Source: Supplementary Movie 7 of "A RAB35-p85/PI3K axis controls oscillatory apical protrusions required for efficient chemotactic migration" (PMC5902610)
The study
The authors change the level of RAB35 in cultured cells, mainly mouse embryonic fibroblasts (MEFs), and test what it does to actin-rich protrusions and to migration, with and without growth factors such as PDGF.

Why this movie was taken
It is the live chemotaxis assay. MEFs were loaded into fibronectin-coated Ibidi 2D chemotaxis slides and exposed to a PDGF-BB gradient (0–20 ng/ml). Top panel: control cells carrying a non-targeting short hairpin RNA (shCtrl). Bottom panel: cells stably silenced for Rab35 by short hairpin RNA (shRab35). Imaging is phase contrast with a ×10 objective; there is no fluorescent marker. One picture every 5 min for 24 h; the printed clock runs from 00:00 to 24:00 (hours:minutes). Scale bar 100 µm. The direction of the gradient is not marked in the first and last frames or stated for this movie, and the long lines and ring shapes in the background are not explained.

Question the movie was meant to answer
How do control and Rab35-silenced fibroblasts move over 24 h in a PDGF gradient, and do they differ?

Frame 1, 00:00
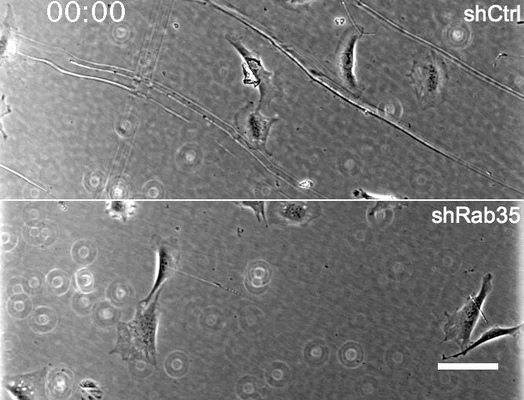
Mouse embryonic fibroblasts are crawling cells: branched actin pushes out a thin lamellipodium at the front, integrins grip the fibronectin coat, and myosin II contraction pulls the cell body and tail forward. In fibroblasts generally, PDGF-BB activates its receptor and, through PI3K and Rac, drives actin assembly. A shallow gradient can bias where the front forms, so that random crawling becomes directed. RAB35 is a membrane-traffic GTPase that other work links to endosomal recycling, actin and PI3K signalling. Silencing it asks whether fibroblasts need it to move at all, or to keep a heading in the gradient.

At the start, both populations are sparse, and most cells are already attached and spread. Among controls, one cell is a narrow crescent, another has a broad, thin lamella around its granular centre, and two lie in contact. Rab35-silenced cells also form adhesions and polarise: one slender cell meets a broad, ragged-edged neighbour, and two more are close together near the opposite side. A compact cell with a bright phase halo is probably poorly spread or rounding.

Shapes are mixed in both groups, with no shared orientation evident. One image cannot give speed or direction, and the gradient axis is unmarked, so displacement over time must answer the question.

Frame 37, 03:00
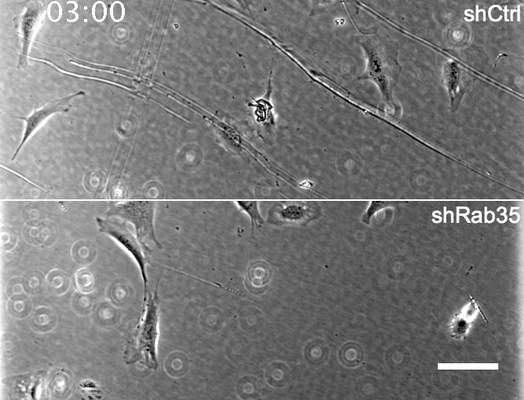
Both populations are crawling, and one Rab35-silenced cell also divides. The broad cell of the far pair withdraws its lamella and leaves spiky retraction fibres by 02:00. It becomes a bright sphere by 02:30 and two joined lobes by 03:00, with the lower one roughening as if respreading. This sequence fits mitotic rounding followed by cleavage. Other work gives RAB35 a role in late cytokinesis, but abscission cannot be judged here.

Control cells remodel and translocate by roughly 40–70 µm: the crescent opens a broad lamella and shifts sideways, and the touching pair separates. Several controls drift toward the same side, but the pair does not, so a chemotactic bias is unproven.

Among silenced cells, the slender one advances about as far, stretching a thin tail back to its neighbour, which narrows but barely moves, as does a flat cell nearby. Losing Rab35 therefore does not abolish crawling. The compact haloed cell noted earlier was spreading: it flattens by 00:30 and later reaches the slender cell.

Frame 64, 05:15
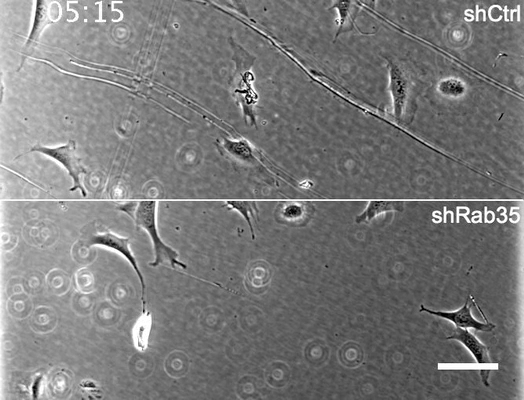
The Rab35-silenced cells are still cycling. The two lobes seen at 03:00 sprout spiky protrusions by 03:20, become distinct by about 04:30 and are flat, polarised daughters by 05:15, which confirms the division. Silenced cells can therefore furrow, rebuild adhesions and repolarise within about two hours, though the daughters still touch, so abscission remains unresolved. The cell trailing the slender one withdraws its margins into spikes by 04:50 and is bright and contracted by 05:15, probably entering mitosis, although detachment is possible.

The slender cell fans out a thin lamella but its body shifts little, perhaps held by the tail still reaching that rounding neighbour. Above it, another silenced cell pushes out a long process with a spreading tip, so protrusion persists.

Controls keep crawling roughly 40–70 µm but disagree on heading: the former crescent turns and forms a new front, while the debris-carrying cell travels nearly the opposite way. One control compacts into a haloed oval. This weakens the earlier hint of shared drift.

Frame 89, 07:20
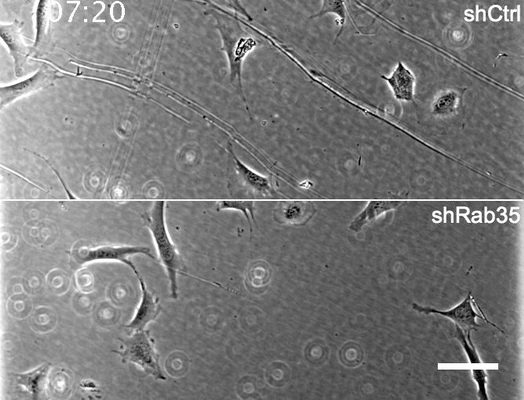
The contracted Rab35-silenced cell was indeed entering mitosis: it is a sphere by 05:35, splits into two lobes by 05:55 and forms two flattened daughters by 06:20. These daughters respread faster than the first pair, so Rab35 loss has not generally blocked cleavage or adhesion rebuilding. Of the older daughters, one elongates and crawls away while its sister largely stays put, a thin contact still joining them.

The slender cell's tail loses contact with the rounded neighbour by 05:35, yet its body does not spring forward, so my tether idea is weakened; the tail probably has its own adhesions. It touches a daughter again by 06:20, while a second process reaches the silenced cell above, whose spread tip tapers as its body advances.

Controls still disagree on heading: the debris-carrying cell advances about 60 µm, drawing out a long tail, while two others crawl roughly the opposite way. The haloed oval re-extends and contracts without dividing; its neighbour broadens, then withdraws its lamella. Chemotaxis remains unproven.

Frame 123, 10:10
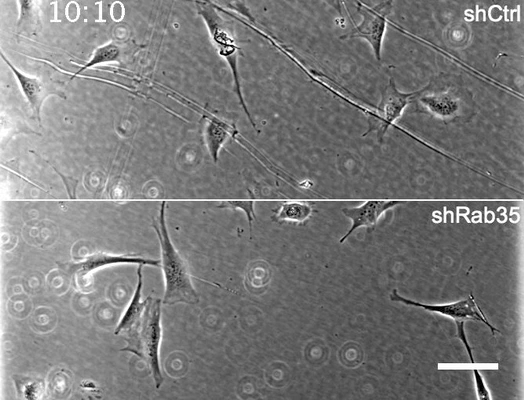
A control fibroblast divides, showing that this population is cycling too. The cell that had withdrawn its lamella by 07:20 was preparing for mitosis: it is a bright sphere by 07:30, two lobes at 08:00, two spiky, respreading daughters by 08:10 and flattened by 08:45. This pace resembles the second silenced division. One daughter breaks away after 08:30 and crawls roughly 90 µm from the division site, while its sister stays near and touches the neighbour.

Controls still scatter in heading. One travels about 95 µm, another enters the field against that direction, and the debris-carrying cell stretches its tail with little body movement.

Rab35-silenced cells remain protrusive, but most bodies move less. The newer daughters elongate side by side; one daughter of the older pair lengthens a process while its body barely shifts, and its sister, still linked, creeps away. The cell above opens a broad lamella and advances about 50 µm. Near the top edge, a flat cell that has stayed in place pulls in its margin from about 09:00, leaving spikes around a compact body. Silencing may weaken conversion of protrusion into translocation, but contacts and few cells leave that tentative.

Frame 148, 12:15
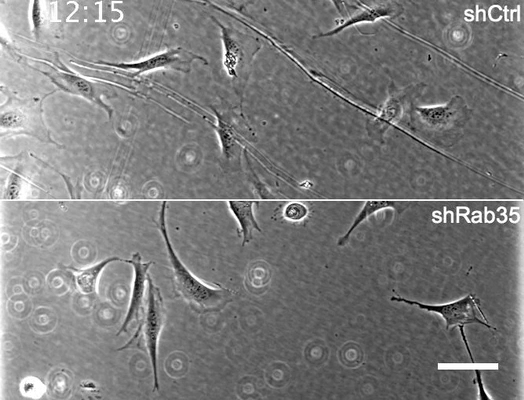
The clearest difference now is how cells couple front extension to rear release. Two control fibroblasts translocate about 80–90 µm toward the same side. One compacts and withdraws its rear around 10:50, then extends a forward process and a thin trailing one, as expected when myosin contraction and adhesion release follow protrusion. They end up aligned with the long background lines, so contact guidance could explain the shared heading as well as PDGF. Other controls barely travel: the debris-carrying cell thins its tail, and one daughter flattens in place.

The fastest Rab35-silenced cell advances about 50 µm behind a broad lamella but leaves its long tail anchored. The slender cell loses contact with it by about 11:10 and shortens its process, so release is not blocked. On the far side, the older daughter hardly moves as its link to its departing sister thins.

Two other silenced cells round up and neither cleaves by 12:15. The one at the top edge, already withdrawing its margin, is a haloed oval by about 10:30 and keeps tightening, with scattered fragments where its spikes were; one near the lower edge is a bright sphere by 10:55. Both stay round far longer than the earlier dividing cells, suggesting prolonged mitosis, detachment or death.

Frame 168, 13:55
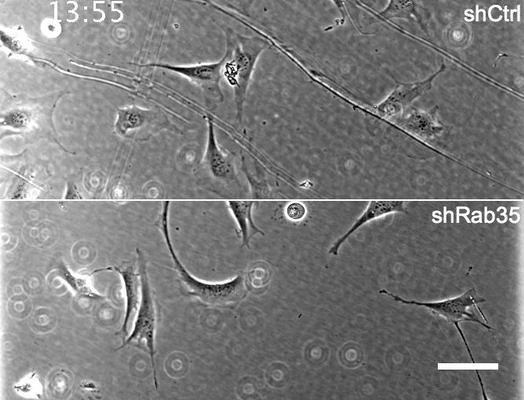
Control fibroblasts are completing full crawling cycles, while most Rab35-silenced bodies advance much less. The two fast controls travel a further 85–100 µm toward the same side. One pulls in its long tail by 12:50, rebuilds a lamella and reaches the debris-carrying cell, whose body shifts away from the contact. The other drags its rear forward steadily from about 13:00, then loses the last hold at 13:45–13:50 and compacts, probably as myosin tension overcomes adhesion. Both now lie clear of the background lines, weakening contact guidance as their sole cue; but another control moves about 45 µm on a different heading, so chemotaxis remains unproven. A further control rounds up by 13:25.

The leading Rab35-silenced cell keeps a broad lamella but moves only about 35 µm, its tail still anchored. The paired cells and the older daughter barely shift, supporting poor conversion of protrusion into translocation. The top-edge sphere shrinks without cleaving, making arrest or death likelier than normal mitosis. The lower rounded cell pushes out a process by 13:15 and turns irregular by 13:50, perhaps respreading, though two daughters are not resolved.

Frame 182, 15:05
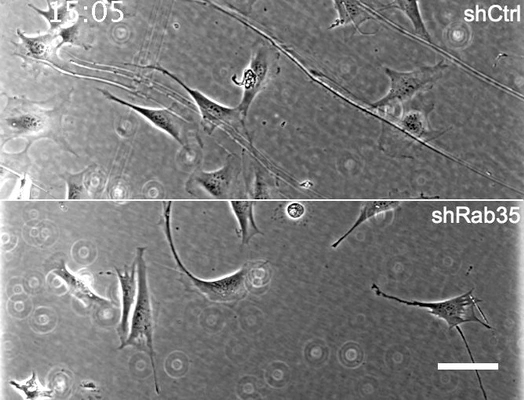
Control fibroblasts keep pairing front extension with rear release. One opens a lamella, then draws out a tail and carries its body about 50 µm. The cell that met the debris-carrying fibroblast turns and travels about 65 µm; contact inhibition of locomotion could explain the turn, although the two touch again by 15:05. Both head toward the same side, but they run beside or across the background lines, so contact guidance again competes with PDGF. A third control pulls in its tail by 14:05 and spreads into a broad fan. The control that rounded up splits into two bright lobes by 14:05, and its daughters are respreading by 15:05, which makes that rounding mitosis.

The leading Rab35-silenced body moves only about 20 µm, its long tail still anchored, and the pair barely shifts. The older daughter lengthens its process slightly without translocating, so protrusion still outpaces body movement. The slender cell, now the bright neighbour beside the pair, flattens as the thin process that joined it to them breaks into fragments. The top-edge sphere, uncleaved after about four and a half hours, looks increasingly like arrest or death.

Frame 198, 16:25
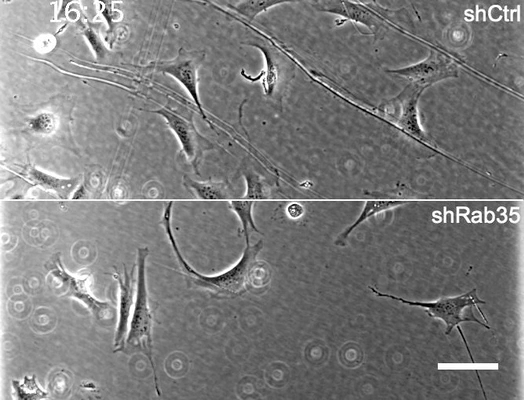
Control fibroblasts keep repolarising and moving, whereas the Rab35-silenced cells mostly reshape in place. The control touching the debris-carrying cell breaks contact by 15:30, narrows into a taut spindle, then fans a new lamella from its former tail end by 16:25. Its body has gone back roughly 75 µm. That reversal fits contact inhibition of locomotion, with Rac activity probably re-established at the old rear, and weakens PDGF as the dominant cue here. The debris-carrying cell also retracts its contacting process. Nearby, another control keeps its heading for about 40 µm as its tail shortens. At the far edge, one control withdraws into a sphere by 16:10, probably entering mitosis, but has not cleaved.

The leading Rab35-silenced cell turns its lamella toward the process of the cell above and meets it, yet its body shifts only about 15–20 µm and its tail stays anchored. The pair and older daughter barely travel. The top-edge sphere remains uncleaved after about six hours, which argues further against normal mitosis.

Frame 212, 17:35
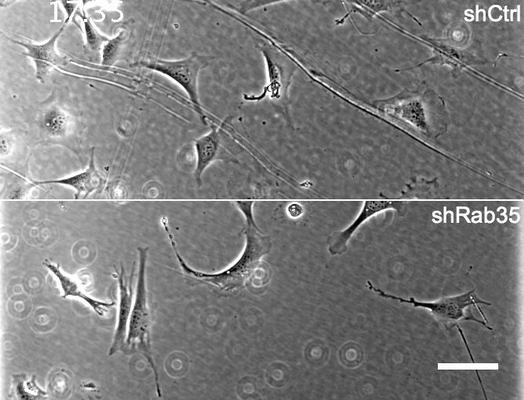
Control fibroblasts again complete both division and crawling steps. The sphere at the far edge elongates into joined lobes by 16:35 and bristles with spikes by 17:00. At least one daughter is flat by 17:35, confirming mitosis. Below the lines, one control keeps its tail until about 17:10, then pulls it in as its body shortens and moves about 45 µm, consistent with contractile rear release. The formerly touching pair separates: one moves off along a background line while the other fans out a lamella, perhaps contact inhibition. Headings still differ, so chemotaxis remains unproven.

The leading Rab35-silenced cell loses only the far part of its tail. That part retracts by 17:05 to a bright knob at a nearer anchor, where the tail already gripped, and the knob then stays in place while the tail behind it thins and beads. The body still edges forward by roughly 15–25 µm. Rear adhesion therefore remains a possible brake, alongside poor traction or front-rear coordination. A neighbour narrows, the pair stays put, and the older daughter compacts, but the silenced cell at the top edge advances about 20 µm behind a broad tip.

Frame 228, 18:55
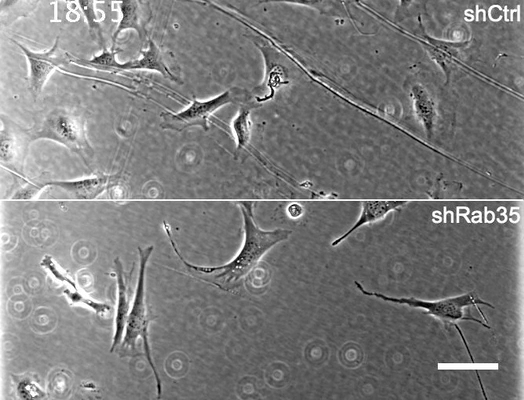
Control fibroblasts keep converting protrusion into whole-cell movement. Below the lines, one pulls in its tail by 18:00, fans a lamella across them and meets another control around 18:30. That second cell stretches a taut tail until 18:40, then releases it, probably as contractile tension overcomes adhesion. Each body has moved roughly 60–70 µm; after contact the first narrows into a crescent and the second has a lamella facing away, which suggests contact inhibition. Their paths differ, so PDGF guidance remains unproven.

The leading Rab35-silenced cell pushes a new front about 40 µm, but its body moves only 15–20 µm and its tail knob hardly shifts, so the rear still holds. The top-edge cell's broad tip collapses to a thin process, and the older daughter's process gains about 20 µm with little body movement.

Beside the pair, the silenced cell that was slender at the start rounds up by 17:50, becomes irregular by 18:15 and re-extends as two slender, end-to-end segments by 18:55. That pace fits mitosis, but separate daughters are unclear, so contraction and respreading remain possible.

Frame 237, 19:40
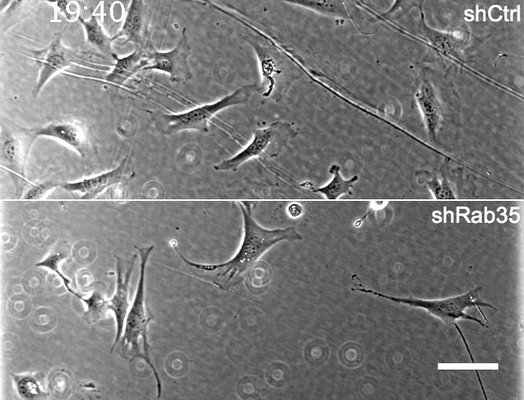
The cells split between dividing and migrating. Beside the pair, the silenced cell that rounded at 17:50 now consists of two flattening bodies, each with its own spread margin, joined by a thin strand. That makes mitosis much likelier than my alternative of one cell respreading. The strand may be an intercellular bridge, and other work links RAB35 to its abscission, but a persisting bridge is also normal at this stage. The silenced cell at the top edge contracts from 19:20 into a bright mass as its process thins into a beaded retraction fibre, probably entering mitosis, though detachment is possible.

Among controls, the crescent cell touches the debris-carrying cell's process by 19:10, separates by about 19:25, then fans a lamella away and shifts roughly 30 µm, again fitting contact inhibition. Another crawls in at the lower edge behind blunt, changing protrusions.

The leading silenced cell extends its front about 20 µm while its body barely moves, as does the older daughter, so the mismatch persists.

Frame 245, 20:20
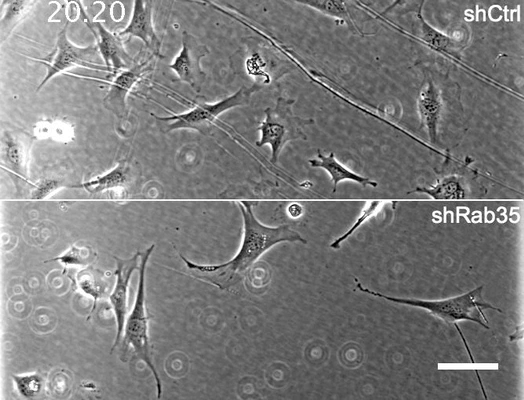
Control fibroblasts both divide and migrate. One withdraws its lamella at 19:45, is nearly spherical by 19:55 while keeping a short tail, forms two lobes by 20:15 and bristles with spikes by 20:20: mitotic rounding, cleavage and early respreading in about half an hour. Above it, a touching pair separates. One cell crosses the lines and the other shifts about 35 µm, each with a lamella facing away, again fitting contact inhibition. The former crescent pulls in its rear by 20:15 as its body moves about 25 µm.

Beside the silenced pair, the strand between the new daughters thins and is no longer clear by 20:20. Abscission is possible, though phase contrast cannot prove it, and the daughters have not moved apart. The top-edge mass pushes a thick process along its retraction fibre from 19:55, so it stayed attached; the field edge hides whether it divided. The leading cell's tail knob flattens into a spread tip, but its body and the older daughter's barely move.

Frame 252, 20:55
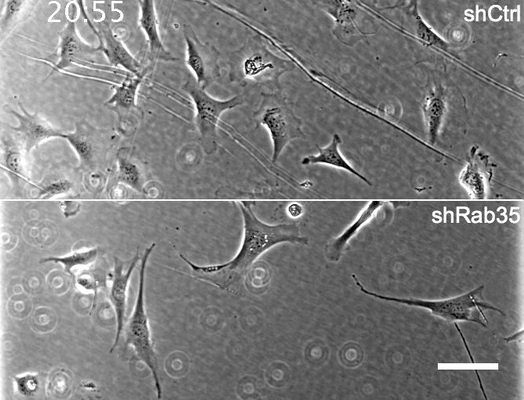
Control fibroblasts rebuild adhesions and fronts quickly. The dividing cell's daughters lose their bright rounded shape between 20:25 and 20:30, spread thin lamellae by 20:40 and are broad and flat by 20:55, still joined by a narrow strand, probably an intercellular bridge. Their lower neighbour breaks its long contact by about 20:40 and moves its body roughly 25 µm behind a reoriented lamella. The cell across the lines withdraws one end by 20:50 and opens a lamella from its side, a repolarisation rather than a long step. Near the lower edge, another advances about 45 µm behind dark, ruffled protrusions, releasing its trailing process and leaving a fragment. Headings still differ, so chemotaxis remains unproven.

Among Rab35-silenced cells, the top-edge one widens the tip of its process into a lamella from 20:45, so it is respreading, although division stays hidden. Of the recent daughters, one lengthens while the other stays compact. The pair, leading cell and older daughter barely move, sustaining the contrast with controls.

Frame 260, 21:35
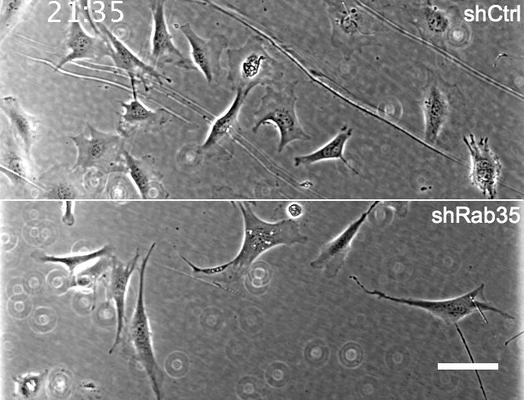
Control fibroblasts finish separating and keep moving. The strand between the recent daughters persists to 21:10 and is gone by 21:15, about an hour after cleavage; they shift apart, one bristling with retraction spikes. This fits abscission, perhaps aided by migration pulling on the bridge, though simple rupture is possible. The cell crossing the lines carries its body about 30 µm behind a lamella, stretching a taut tail toward its neighbour. Nearby, a broad multipolar control collapses into a spindle between 21:20 and 21:30, extending toward the debris-carrying cell, probably through fast contractile rear release. Headings remain mixed.

Among Rab35-silenced cells, the respreading top-edge cell now flattens and brings its granular body about 40 µm or more into view behind a fanned front, leaving a thin tail. Effective translocation is therefore possible without normal RAB35 levels, so the defect looks partial. The older daughter's long process becomes beaded and wavy near its tip but does not shorten, while its opposite end lengthens and its body barely moves; the elongated pair is also nearly static.

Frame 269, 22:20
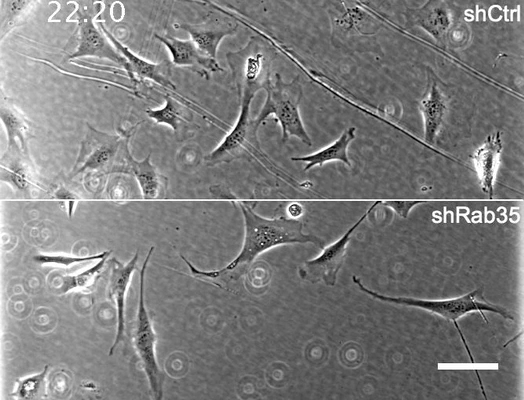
Control fibroblasts keep coupling new fronts to rear release. The cell crossing the lines fans a lamella at 21:40, detaches the tail tethering it to its neighbour by about 22:00, then pulls its margins inward. Its body travels roughly 55 µm, consistent with myosin contraction after protrusion. Nearby, one control pulls in a long tail and shifts about 40 µm until it meets a former spindle that has opened a lamella. The spiky control near the far edge contracts into a bright, narrow body, perhaps entering mitosis or loosening its adhesions.

Among Rab35-silenced cells, the leader extends its front about 30 µm to touch the top-edge cell, but its body moves only about 10 µm. The top-edge cell advances about 20 µm, and another spread cell appears beside its tail, possibly the sister from a hidden division. The older daughter's long process smooths and thickens at its beaded end without much change in length, while the body stays put. The recent daughters narrow and separate more clearly but barely translocate.

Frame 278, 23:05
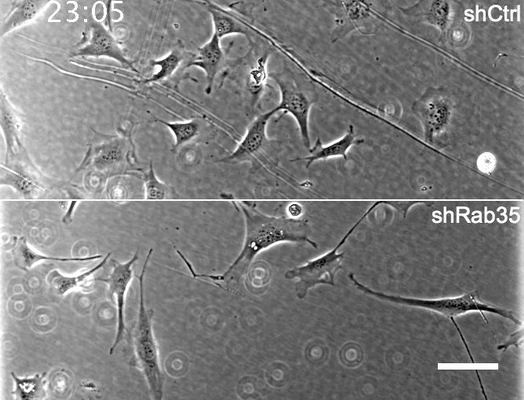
Control fibroblasts keep pairing protrusion with rapid rear release. In the group along the lines, one stays spread against its neighbour, then contracts between 23:00 and 23:05 and pulls its long process free, as expected if myosin tension overcomes adhesion. The spindle lying across the lines loses the debris-carrying cell by about 23:00, contacts the neighbour beside it and shifts its body roughly 30 µm. Below the lines, a small control travels about 45 µm with a lamella leading. The spiky far-edge control is a sphere by 23:05, which favours mitotic entry, but it has not cleaved.

Among Rab35-silenced cells, the recent daughters, nearly static before, now crawl: one moves its body about 50 µm, leaving a thin tail, the other about 30 µm. The top-edge cell turns its front away from the leader and moves about 25 µm. This supports a partial, variable defect, since the leader and older daughter barely shift. Bright beads in the leader's tail run some 40 µm into its body by 22:50, probably vesicles or tail cytoplasm being drawn in.

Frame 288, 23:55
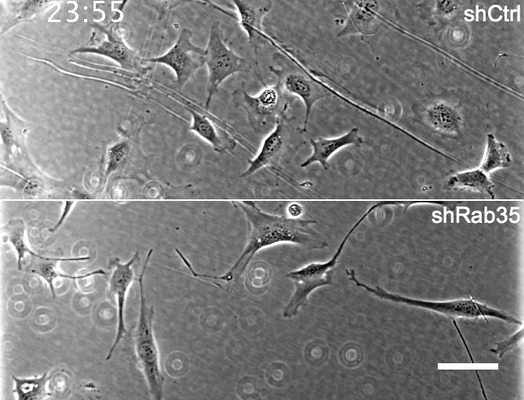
Control fibroblasts finish one more division while others keep remodelling. The far-edge sphere cleaves into two lobes by 23:30, bristles with spikes by 23:40 and forms two flattened, still-touching daughters by 23:55, confirming mitosis. The cell that contracted at 23:05 reopens lamellae by 23:15, so that contraction was a crawling step rather than rounding. The small control below the lines moves roughly 35 µm onto them and elongates along them, as expected for contact guidance. The debris-carrying cell shifts about 40 µm, then fans a lamella.

Rab35-silenced cells still show the partial defect. The recent daughters crawl about 25–40 µm away from the pair, trailing thin processes. The top-edge cell extends its front about 30 µm, but its body shifts only about 15 µm. The leader and older daughter move little, and the pair stays put.

Near the end, silencing appears to spare protrusion and division but often weakens translocation. With few cells, mixed headings and an unmarked gradient, chemotaxis remains unresolved.

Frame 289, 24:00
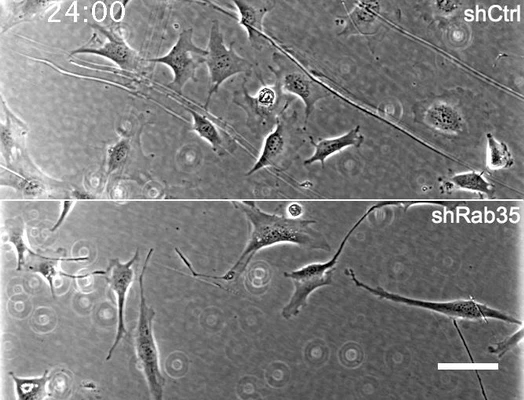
The newest control daughters lose their visible contact in this last five-minute step, roughly half an hour after cleavage and faster than the earlier control pair. The upper one contracts into a brighter wedge. The lower one draws in its margin, leaving a short spike toward its sister and dark fragments on its far side, as expected when myosin tension pulls against new adhesions. This may be abscission or simply loosened contact, since phase contrast could miss a thin bridge. Other controls change only slightly.

Among Rab35-silenced cells, the leader, the pair and the older daughter with its long process stay essentially in place, which is too short a test to add to the contrast.

Over 24 h, silenced fibroblasts protrude, divide and sometimes crawl well, but most move their bodies less than controls. Weakened front-rear coordination or traction is my best guess. Loss of PDGF-directed steering cannot be judged here without the gradient axis and more tracked cells.

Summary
Fibroblasts crawl by extending an actin-driven lamellipodium, gripping fibronectin, then contracting and releasing the rear. Many control cells completed this cycle repeatedly: two fast ones moved about 165–185 µm between 10:10 and 13:55. Others fanned new fronts and released tails (17:10, 18:40, 22:00), often turning after touching neighbours.

Rab35-silenced cells also built lamellae and long processes, but most bodies travelled less. In rough hour-by-hour tracks, control bodies averaged about 24 µm per hour and silenced bodies about 13, with overlap: the slowest control matched the silenced average. The silenced leader looked almost still over short intervals, yet it ended about 160 µm from its 12:15 position, slow rather than immobile. The adjacent pair and the older daughter stayed within about 50 µm of theirs. Some silenced cells moved well late: the top-edge cell around 21:35 and two recent daughters, one by about 50 µm, by 23:05.

Both populations divided. Silenced cells cleaved at about 02:45 and 05:50, and the cell that was slender at the start had given two clear daughters by 19:40. Controls cleaved near 08:00, 14:05, 16:35, 20:15 and 23:30. Silencing therefore did not abolish protrusion, cleavage or respreading. One silenced cell rounded by about 10:30, shrank and never cleaved or respread by 24:00, most likely arrest or death.

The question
Partly answered. Controls generally travelled faster and remodelled more, whereas silenced cells often protruded without matching body movement; 12:15, 18:55, 21:35 and 24:00 show this best. The defect is variable. The late silenced movers crawled well, and the debris-carrying control, though it kept moving, ended only about 50 µm from where it began.

Chemotaxis is not answered: the gradient axis is unmarked, control headings are mixed, and contact or background lines may steer cells. The control field also becomes more crowded, through division and immigration, so contacts differ between groups, and two fast controls supply much of the speed difference. Weakened traction, slow rear release or poor front-rear coordination are my inferences. Tracking many cells against a known gradient, with Rab35 rescue, would decide.

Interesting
1. The silenced older daughter advances the tip of one process by about 90 µm between 12:15 and 24:00 while its body ends within about 30 µm of its starting place. This could mean extension uncoupled from traction. The observation is strong, but the cause is uncertain because a fixed needle-like object beside the body may hold it. Traction-force and paxillin imaging, with rescue, would test this.

2. A straight strand beneath that cell, where its departing sister was linked, persists to 24:00, about 21 hours after cleavage and long after the sister left view. It might be a very delayed intercellular bridge: other work shows that RAB35 recruits MICAL1 for abscission, and that losing MICAL1 delays a fraction of divisions beyond 8.5 hours [PMC5331220]. A retraction fibre is likelier, because its blunt upper end sometimes lies apart from the cell. Tubulin, midbody and membrane markers would distinguish them, alongside timed abscission in both groups.

3. Controls often repolarise after contact, including a reversal of about 75 µm by 16:25. Contact inhibition of locomotion is likely, and might compete with PDGF cues; in other cells a chemoattractant gradient changes the outcome of collisions [PMC4761371]. Density-matched collisions with a Rac reporter, with and without the gradient, would test it.

